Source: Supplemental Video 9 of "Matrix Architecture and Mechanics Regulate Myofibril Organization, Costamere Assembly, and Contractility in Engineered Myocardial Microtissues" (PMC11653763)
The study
The authors seed purified cardiomyocytes derived from human induced pluripotent stem cells (about 100 cells per tissue) on synthetic dextran vinyl sulfone fibre matrices suspended between two flexible PDMS posts. They vary fibre alignment, fibre stiffness and post stiffness and test how the tissues assemble and work.

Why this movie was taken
It is part of a drug test with isoproterenol, a β-adrenergic agonist. Brightfield, no fluorescent marker. Two panels side by side: left, "Before Isoproterenol"; right, "10 nM Isoproterenol". By the methods, the same tissue is filmed before and again 30 min after adding the drug. The tissue runs vertically between one post at the top and one at the bottom; post deflection is used to calculate force. Printed conditions: aligned fibres, matrix modulus 0.68 kPa, post bending stiffness 0.41 N/m. Spontaneous activity was recorded at 65 Hz at 37 °C; the playback rate of this file is not stated and no clock is printed. Scale bar 100 µm.

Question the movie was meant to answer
Does the movement of the tissue and posts differ between the two recordings, and if so, how?

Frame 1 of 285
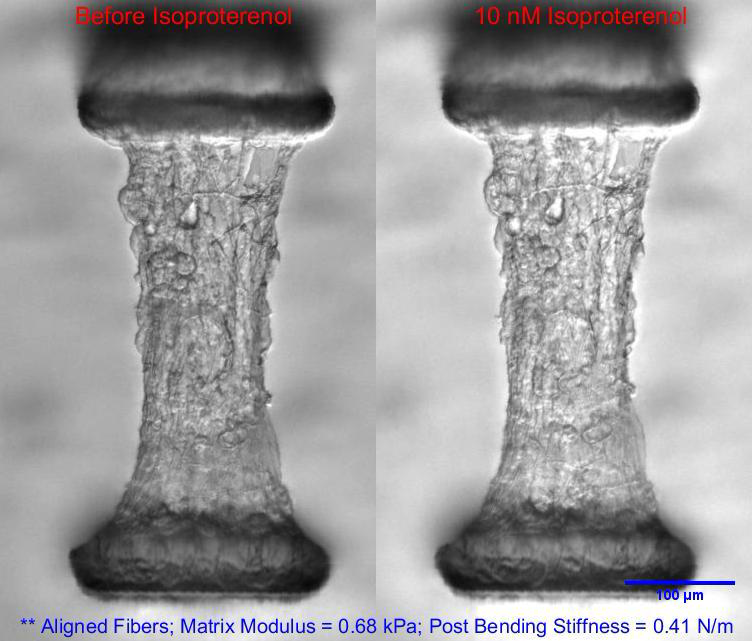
About a hundred seeded human iPSC-derived cardiomyocytes have joined into one strip of muscle on a fibre mat slung between two flexible posts. Streaks running post to post fit cells and fibres lying along the pulling axis, although unlabelled brightfield cannot resolve sarcomeres here. The strip flares at its attachments and narrows to a waist of roughly 115 µm, probably because cell tension has drawn the free edges of the mat inward. Several rounded cells cling to the surface and may add little to the pull.

In such muscle, a spontaneous action potential spreads through gap junctions, calcium enters and triggers release from the sarcoplasmic reticulum, and myosin shortens the strip, bending the posts until calcium is pumped away. Isoproterenol tests control of this cycle: β-receptors raise cAMP and activate PKA, which in mature heart speeds pacing and calcium reuptake and often strengthens the beat. Immature iPSC-derived cells often respond more in rate than in force; in other human microtissues 10 nM raised the rate and left the amplitude unchanged (PMC7290967).

The same droplet-shaped body, rounded cluster and crossing fibre appear in both recordings, so the tissue kept its architecture through 30 min of drug. Both strips look gathered at the lower flare rather than taut, so they may be caught mid-beat, but one frame cannot establish phase, rate or force.

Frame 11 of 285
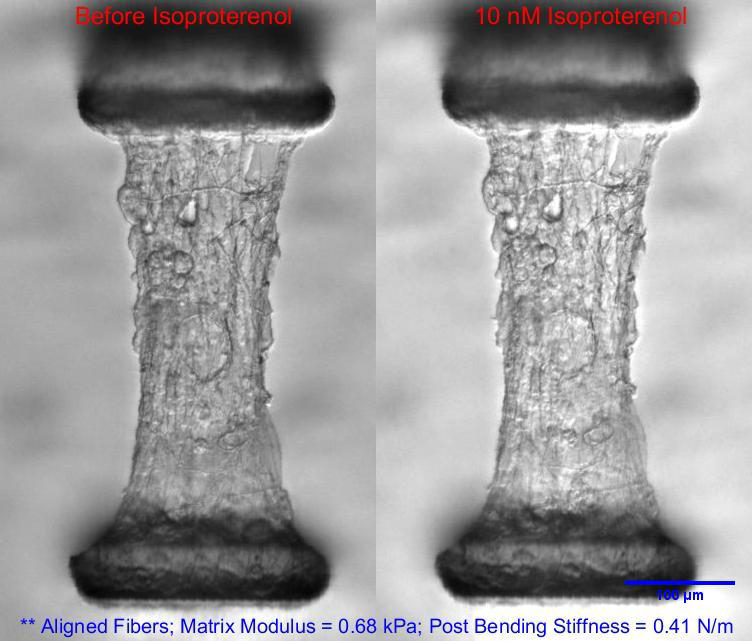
Both strips are in systole and then relax. The isoproterenol-treated cardiomyocytes are still shortening at first, drawing the posts roughly 5 µm closer by about frame 6, while the untreated ones are already near the peak they reach at about frame 4. Each then lets go. The posts end 8 to 10 µm farther apart than they began, and the droplet-shaped body and an oval cell near the lower flare separate by about 2%, so the muscle between them stretches rather than drifting.

Probably calcium is leaving troponin as SERCA and the sodium-calcium exchanger clear it, so cross-bridges detach and the recoil of bent posts and stretched fibres takes over. Although the treated strip peaks later, it is further through its relaxation: it loses half its shortening about three frames after its peak, against about six untreated. PKA acting on phospholamban could speed this step, but one partial beat each cannot establish a drug effect. Their near-simultaneous timing may only reflect how the clips were aligned, and rate needs successive beats.

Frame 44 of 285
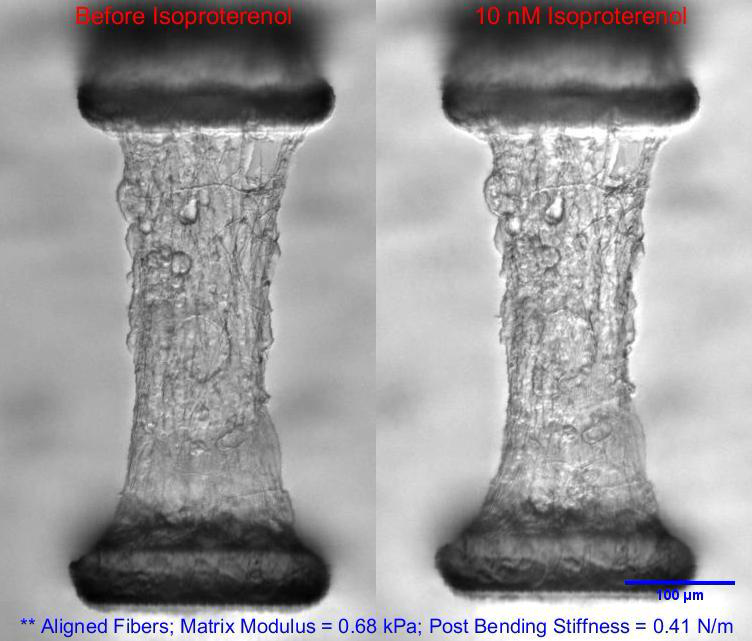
Both tissues finish their recoil within the first several frames, sit in diastole, and then the isoproterenol-treated strip begins its next contraction first. The posts move another 4 to 6 µm apart before both strips come to rest. From about frame 40 the treated lower post moves roughly 7 µm toward the upper one, which itself comes in by nearly 5 µm. The oval cell near the lower flare follows and the texture changes along the strip, so many coupled cardiomyocytes are probably firing together. The untreated strip stays at diastolic length.

Because both tissues relaxed at nearly the same time, the earlier restart is the first hint of a drug effect: a shorter pause between beats. cAMP probably speeds diastolic depolarisation, through HCN pacemaker channels and faster sarcoplasmic reticulum calcium cycling, so threshold is reached sooner. Spontaneous beats also vary, so one interval cannot establish rate. The treated strip may still be mid-shortening, so peak force cannot yet be compared.

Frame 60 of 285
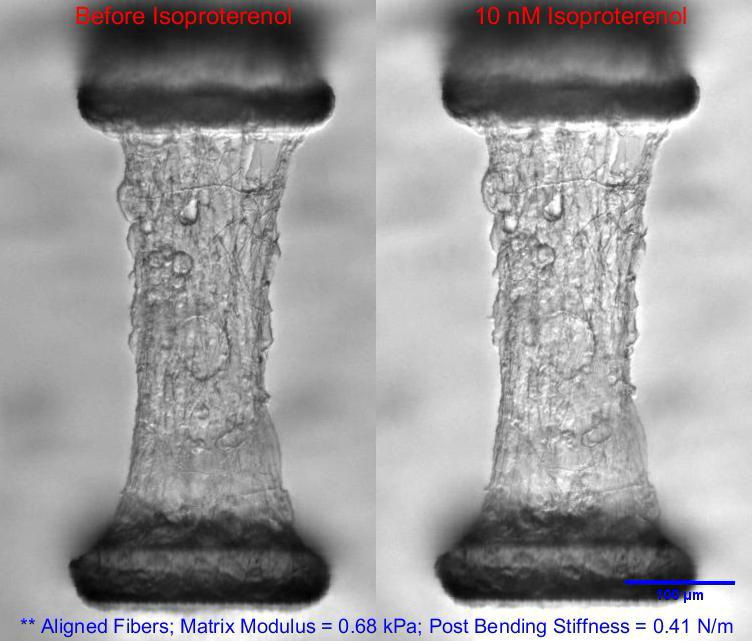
The isoproterenol-treated strip completes a beat and returns to diastole before the untreated strip fires, which happens only in about the last frame or two. The treated cardiomyocytes reach their peak near frame 49, about nine frames after onset, then relax quickly and finally more slowly. The lower post springs back roughly 11 µm and the upper post about 6.5 µm, and the oval cell follows by 3 to 4 µm. At 0.41 N/m, those deflections would correspond to about 4.4 and 2.7 µN. Both posts should feel nearly the same tension, so the unequal travel probably reflects differences in the posts or in where the tissue grips them. There is no matching untreated peak yet to compare.

The waist also widens as the strip lengthens, so contraction had drawn its free edges inward. Because muscle keeps nearly constant volume, the shortened tissue probably thickened out of view.

Calcium reuptake probably ends the beat, and PKA acting on phospholamban may hasten it, but judging that needs an untreated relaxation followed just as closely. The untreated strip begins about 19 frames after the treated one, which strengthens the case for faster pacing, although one cycle could still reflect natural variability.

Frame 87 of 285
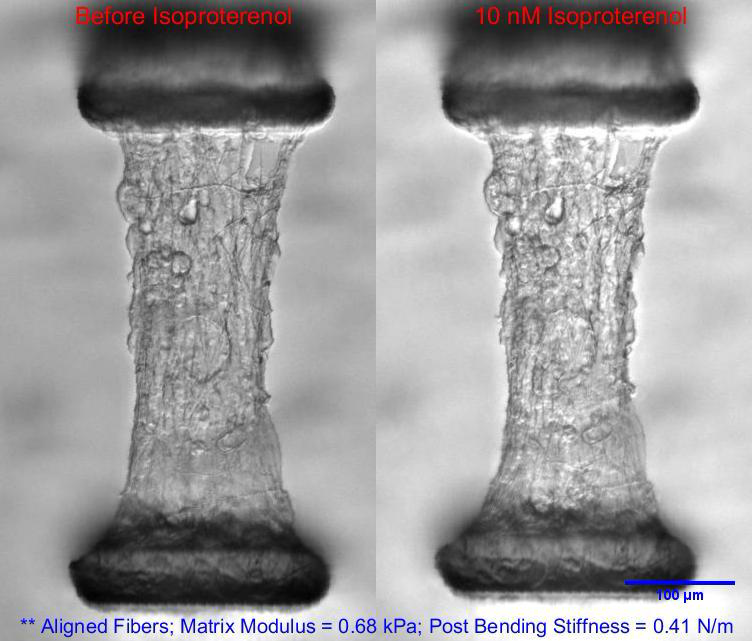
The untreated tissue completes its contraction, and the treated one is already starting another beat as it finishes. The untreated cardiomyocytes shorten fast at first and more slowly toward a peak near frame 73, about 14 frames after onset, with the lower post drawn in about 10.5 µm and the upper post 7 µm. They let go at least as fast as they shortened, lose half that length by about frame 79 and are back near diastole by the current frame. A slow climb and a brisk release fit calcium that stays raised for a while and then falls, letting the bent posts and fibres recoil. SERCA and the sodium-calcium exchanger probably set when that happens.

The treated strip rests until the last few frames, then both posts move inward, its waist narrows and the surface cells shift. Its two contraction onsets lie about 43 frames apart, whereas successive untreated relaxations are separated by about 69. If both clips play equally fast, that supports faster pacing, probably through cAMP acting on diastolic depolarisation.

The untreated peak nearly equals that of the first treated beat, giving no sign of added force, but it takes about 14 frames to reach against nine.

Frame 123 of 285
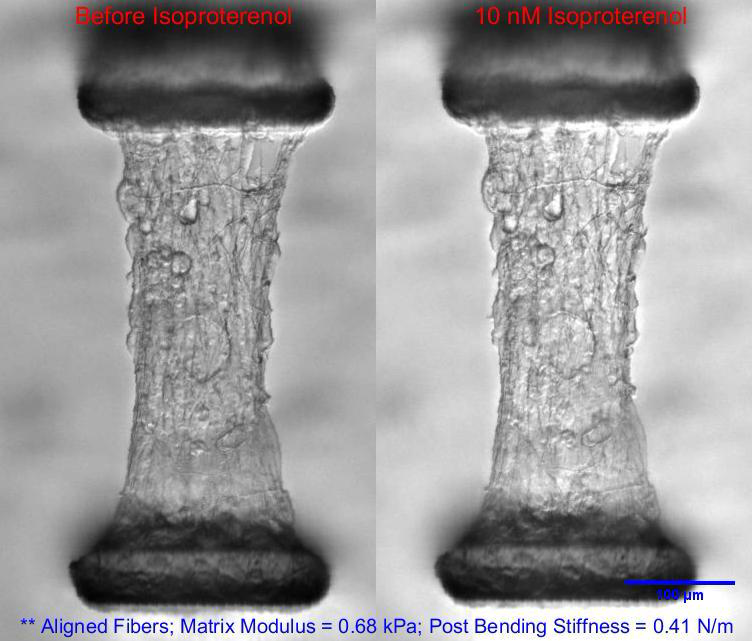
The isoproterenol-treated strip finishes its second beat and settles into diastole, while the untreated strip rests throughout. The treated cardiomyocytes were still shortening at the previous frame. They peak about five frames later with the lower post pulled in roughly 10.7 µm and the upper post 6.5 µm, then give back most of that length within another six frames and the rest more slowly. As they relax, a rounded cell cluster in the upper half moves toward the upper post while both posts spring outward and the waist widens, so tension falls along much of the strip, as coupled cells relaxing together would produce.

The fast recovery suggests calcium leaves the cytosol quickly, perhaps helped by PKA relieving phospholamban's brake on SERCA, but the posts' elastic recoil also contributes.

The treated excursion repeats that of its first beat and matches the untreated beat just finished, in which the posts closed by a similar 17 µm in total. That argues against added force; the shorter beat interval and the quicker beat remain the clear differences.

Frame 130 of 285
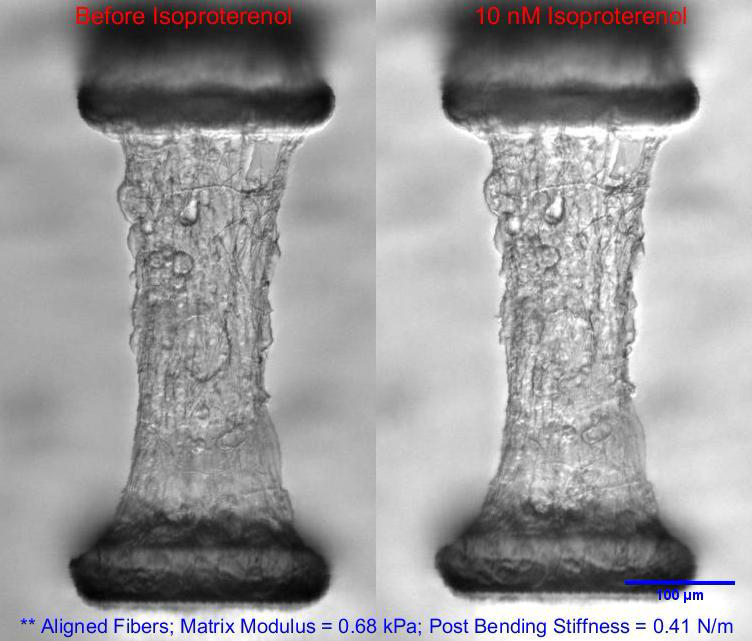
Both tissues now fire at almost the same moment, and the timing strengthens the case for faster pacing. They sit in diastole until the last two or three frames, when the isoproterenol-treated cardiomyocytes shorten fast. The lower post moves inward by roughly 7 µm, and the waist narrows by several micrometres. The untreated strip follows at about the last frame, with a smaller inward shift of the post and edge so far.

The near-coincidence is chance, since these are separate recordings. The treated strip starts its third beat about 43 frames after its second, repeating its previous interval, while the untreated strip starts about 70 frames after its last beat. At equal playback speed, the treated tissue beats roughly 1.6 times as fast. That regularity argues against one stray early beat and fits a pacemaker sped up by β-receptor cAMP, though the currents are unseen.

Both are probably still shortening and at different phases, so their present excursions cannot compare force.

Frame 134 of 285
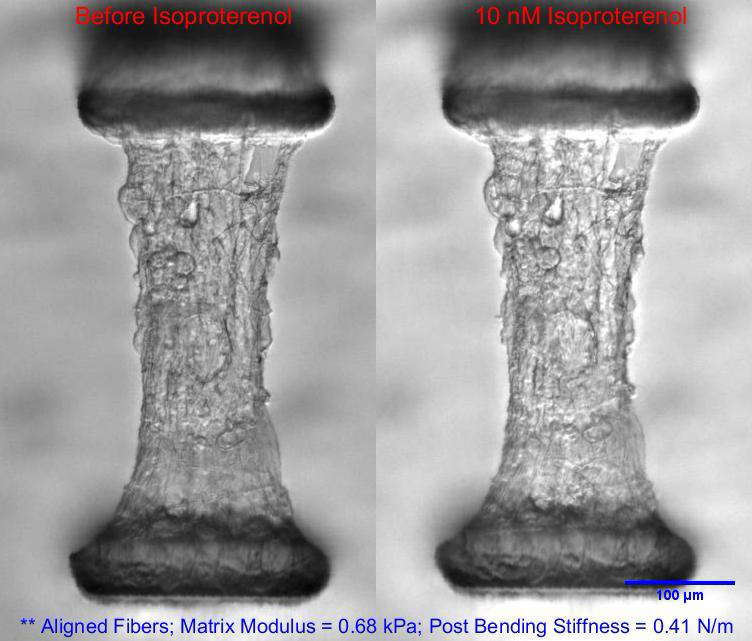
Both strips are now in systole, with the untreated cardiomyocytes doing most of the new shortening and the isoproterenol-treated ones finishing theirs. In the untreated strip the droplet-shaped body and the oval cell near the lower flare draw together by about 1.5%, the waist narrows, and the lower and upper posts come in by roughly 5 and 3 µm. Cells at both ends converge, so the strip is contracting rather than being carried along. The treated strip, which fired about two frames earlier, adds less each frame, as expected near peak force.

In the treated strip cross-bridge pull is probably nearly balanced by the bent posts and stretched fibres. Neither strip has begun to relax.

The two are not yet equally shortened: the treated strip is near its peak, while the untreated one has covered only about two-thirds of the post travel of its earlier beat. The head start explains only part of this. Matched at five to six frames after their own onsets, the treated posts have closed by about 14 µm against 12 µm, so shortening itself is faster with drug. PKA speeding calcium entry and release could do that without raising the final force.

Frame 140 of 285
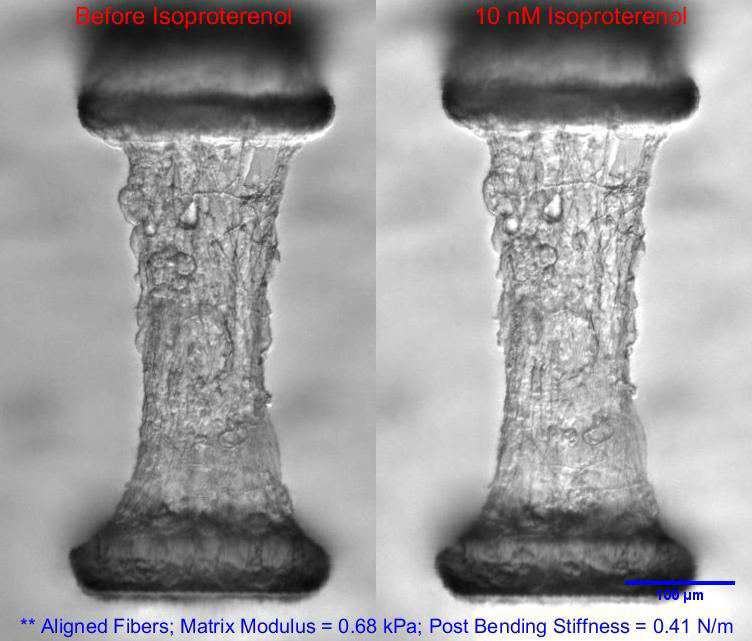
The isoproterenol-treated strip begins to relax while the untreated strip is still shortening. The treated cardiomyocytes peak about two frames into the interval and stay near full shortening for only about four frames. Over the last two, the lower post then springs outward by about 4 µm and faster than it first let go. Since the previous frame the droplet-shaped body and oval cell have separated by 2 to 3%. Tension is therefore falling within the muscle as well as at the posts. Calcium has probably dropped far enough for cross-bridges to detach faster than they reform, and the stored post and fibre strain drives the recoil.

The untreated posts close by a further 5 µm and show no release. This strip fired about two frames later, yet the treated one had already given back about a fifth of its shortening at the equivalent point in its beat. The untreated contraction is therefore slower to peak, not just delayed. Earlier relaxation would fit PKA relieving phospholamban's brake on SERCA. How soon the untreated strip lets go, measured from its own onset, will be the better test.

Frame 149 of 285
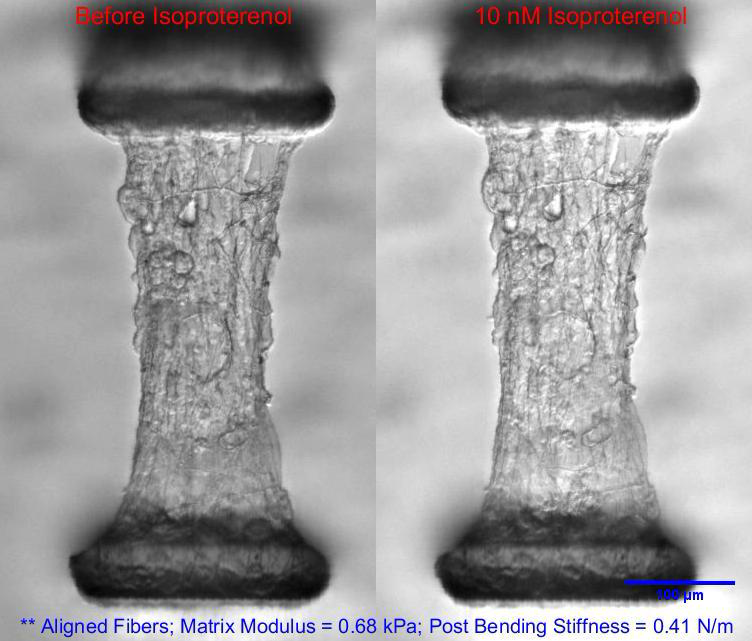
The untreated strip peaks and begins to let go well after its treated counterpart, so the contraction itself is shorter under isoproterenol. The untreated cardiomyocytes reach full shortening near frame 143, about 14 frames after onset, then give way slowly at first. Over the last four frames the lower post springs out by roughly 5 µm and the upper post by more than 3 µm, while the droplet-shaped body and oval cell separate by about 1.5%. The treated strip recovers most of its remaining length in the first few frames and then nearly stops moving.

Measured from each strip's own onset, release gets under way after about 11 frames with drug and 17 without. The two-frame difference in firing therefore cannot explain the gap. The treated relaxation also runs faster: it covers the middle four-fifths of its recovery in about five frames, against seven untreated. Both changes fit PKA relieving phospholamban's brake on SERCA and loosening troponin's grip on calcium. In other human microtissues 10 nM isoproterenol likewise shortened contraction and relaxation (PMC7290967). Faster beating alone can also shorten the action potential and so the contraction, and this movie cannot separate the two.

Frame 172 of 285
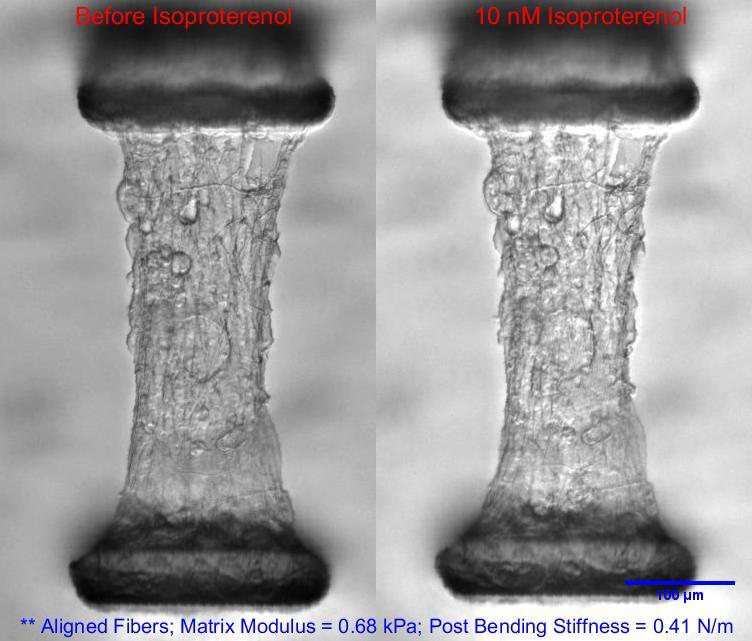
The isoproterenol-treated strip starts its fourth beat while the untreated strip has only just finished its last one. The untreated cardiomyocytes complete most of their recoil in about the first four frames: the lower post springs out a further few micrometres, the waist widens, and the tissue then holds still in diastole. The treated strip rests throughout until the last few frames, when its left edge draws inward by roughly 6 µm, its surface cells and streaks shift, and the lower and upper posts come in by about 4 and 3 µm.

Edge and posts start together, but the edge has covered about 70% of its usual travel and the lower post only 40%. Probably the early pull gathers the compliant mat sideways before tension has risen enough to bend the posts fully. Peak force cannot be read here.

This onset again comes about 43 frames after the previous one, the third similar interval in a row. Such regularity makes chance early beats unlikely and fits a pacemaker reset to a faster rate, probably through cAMP. An untreated interval near 69 frames would put its next beat around frame 198.

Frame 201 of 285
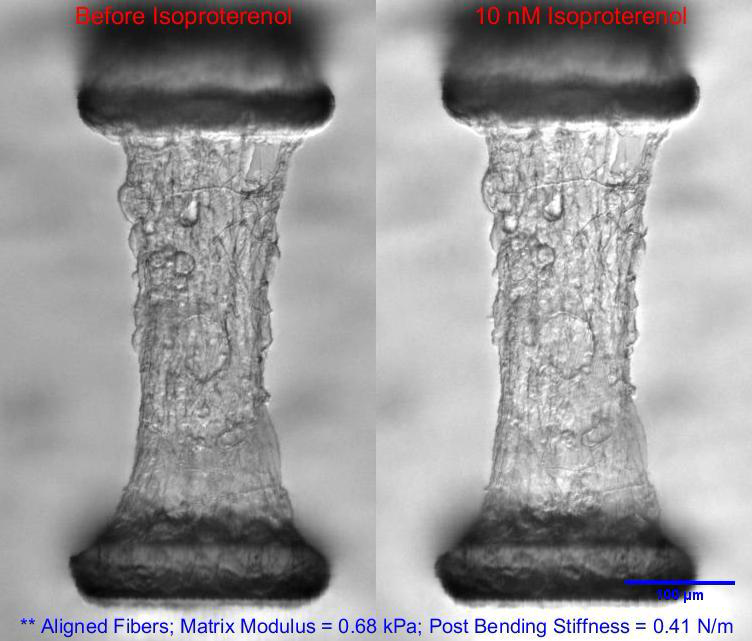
The untreated strip fires again almost exactly when its earlier rhythm predicted, while the treated strip finishes its fourth beat and returns to diastole. The untreated cardiomyocytes rest until about frame 198. Over the last three frames the left edge draws in by 4 to 5 µm, the lower post by nearly 5 µm and the upper post by about 3 µm. The edge is again further through its usual travel than the posts, as in the treated strip's onset, so this belongs to the tissue and not to the drug. With this onset about 69 frames after the last, against about 43 with drug, the slower rhythm looks steady rather than a chance pause.

The treated strip peaks about nine frames after its onset, has given back half its length by 13 frames and about nine-tenths by 16. That repeats its earlier short contraction, as expected if PKA-aided calcium clearance or faster pacing trims each beat. The untreated peak is still to come, so force cannot be compared here.

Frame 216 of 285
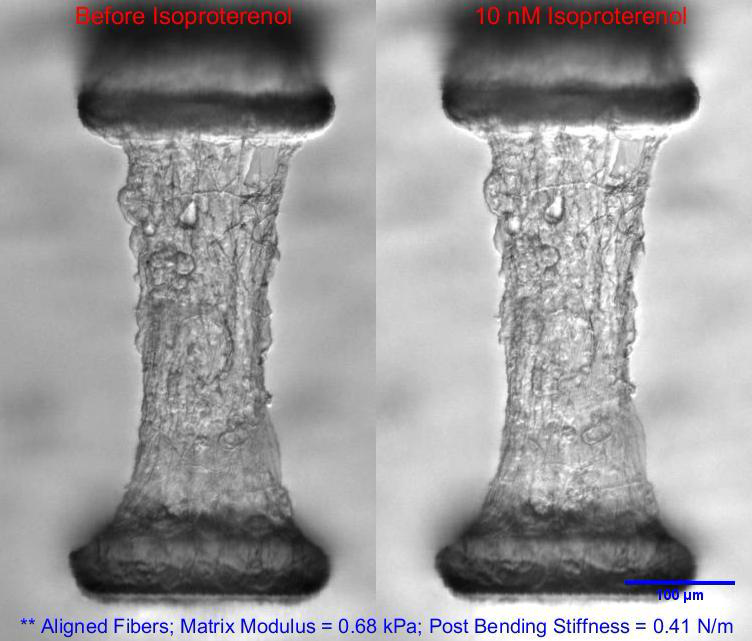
The isoproterenol-treated strip fires its fifth beat just after the untreated strip has passed its own peak. The untreated cardiomyocytes reach full shortening near frame 212, about 14 frames after onset, with the lower post in by about 10.5 µm and the upper post by 7 µm. They then begin to let go, and by the current frame, 18 frames after onset, they have given back about a fifth. The treated strip was back near diastole by that point in its last beat. This second comparison supports a shorter contraction with drug.

The treated strip rests until the last two or three frames. Then its left edge draws in by about 6.5 µm and the lower and upper posts follow by 5 and 3 µm, again about 43 frames after its previous onset.

Onset to release takes about a quarter of the cycle in both: 11 of 43 frames treated, 17 of 69 untreated. Such near-proportional shortening could come from the faster rate itself, through briefer action potentials, as well as from PKA-aided calcium clearance. The treated strip is probably still shortening, so its peak force cannot be compared.

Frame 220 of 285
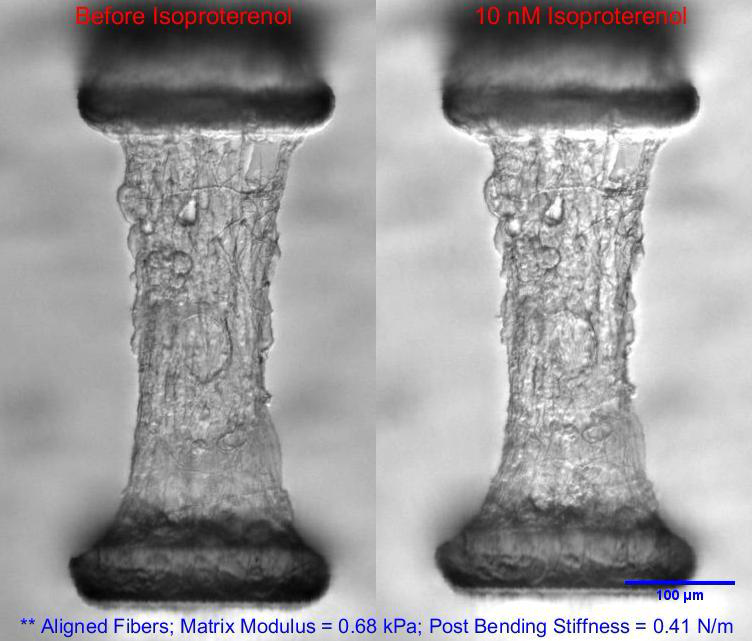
The two strips now pass each other in opposite phases: the untreated cardiomyocytes let go while the isoproterenol-treated ones finish shortening. In the untreated strip the lower post springs outward by roughly 6 µm and the upper post by 4 µm, while the droplet-shaped body and oval cell separate by about 2% and the waist widens. Half of its shortening is lost by about 20 frames after onset, as in its previous beat, so the long contraction looks like a steady property.

The treated lower post comes in by about 4.5 µm and the upper post by nearly 3 µm, more in the first two frames than the last two. The oval cell rises only 1 to 2 µm while the lower post approaches it, so the lower flare itself shortens. The cross-bridges are probably near balance with post and fibre recoil.

The untreated beat now ending had pulled the lower post in about as far as the treated beats do, roughly 10.5 µm. That argues against added force; rate and contraction duration remain the clearer differences.

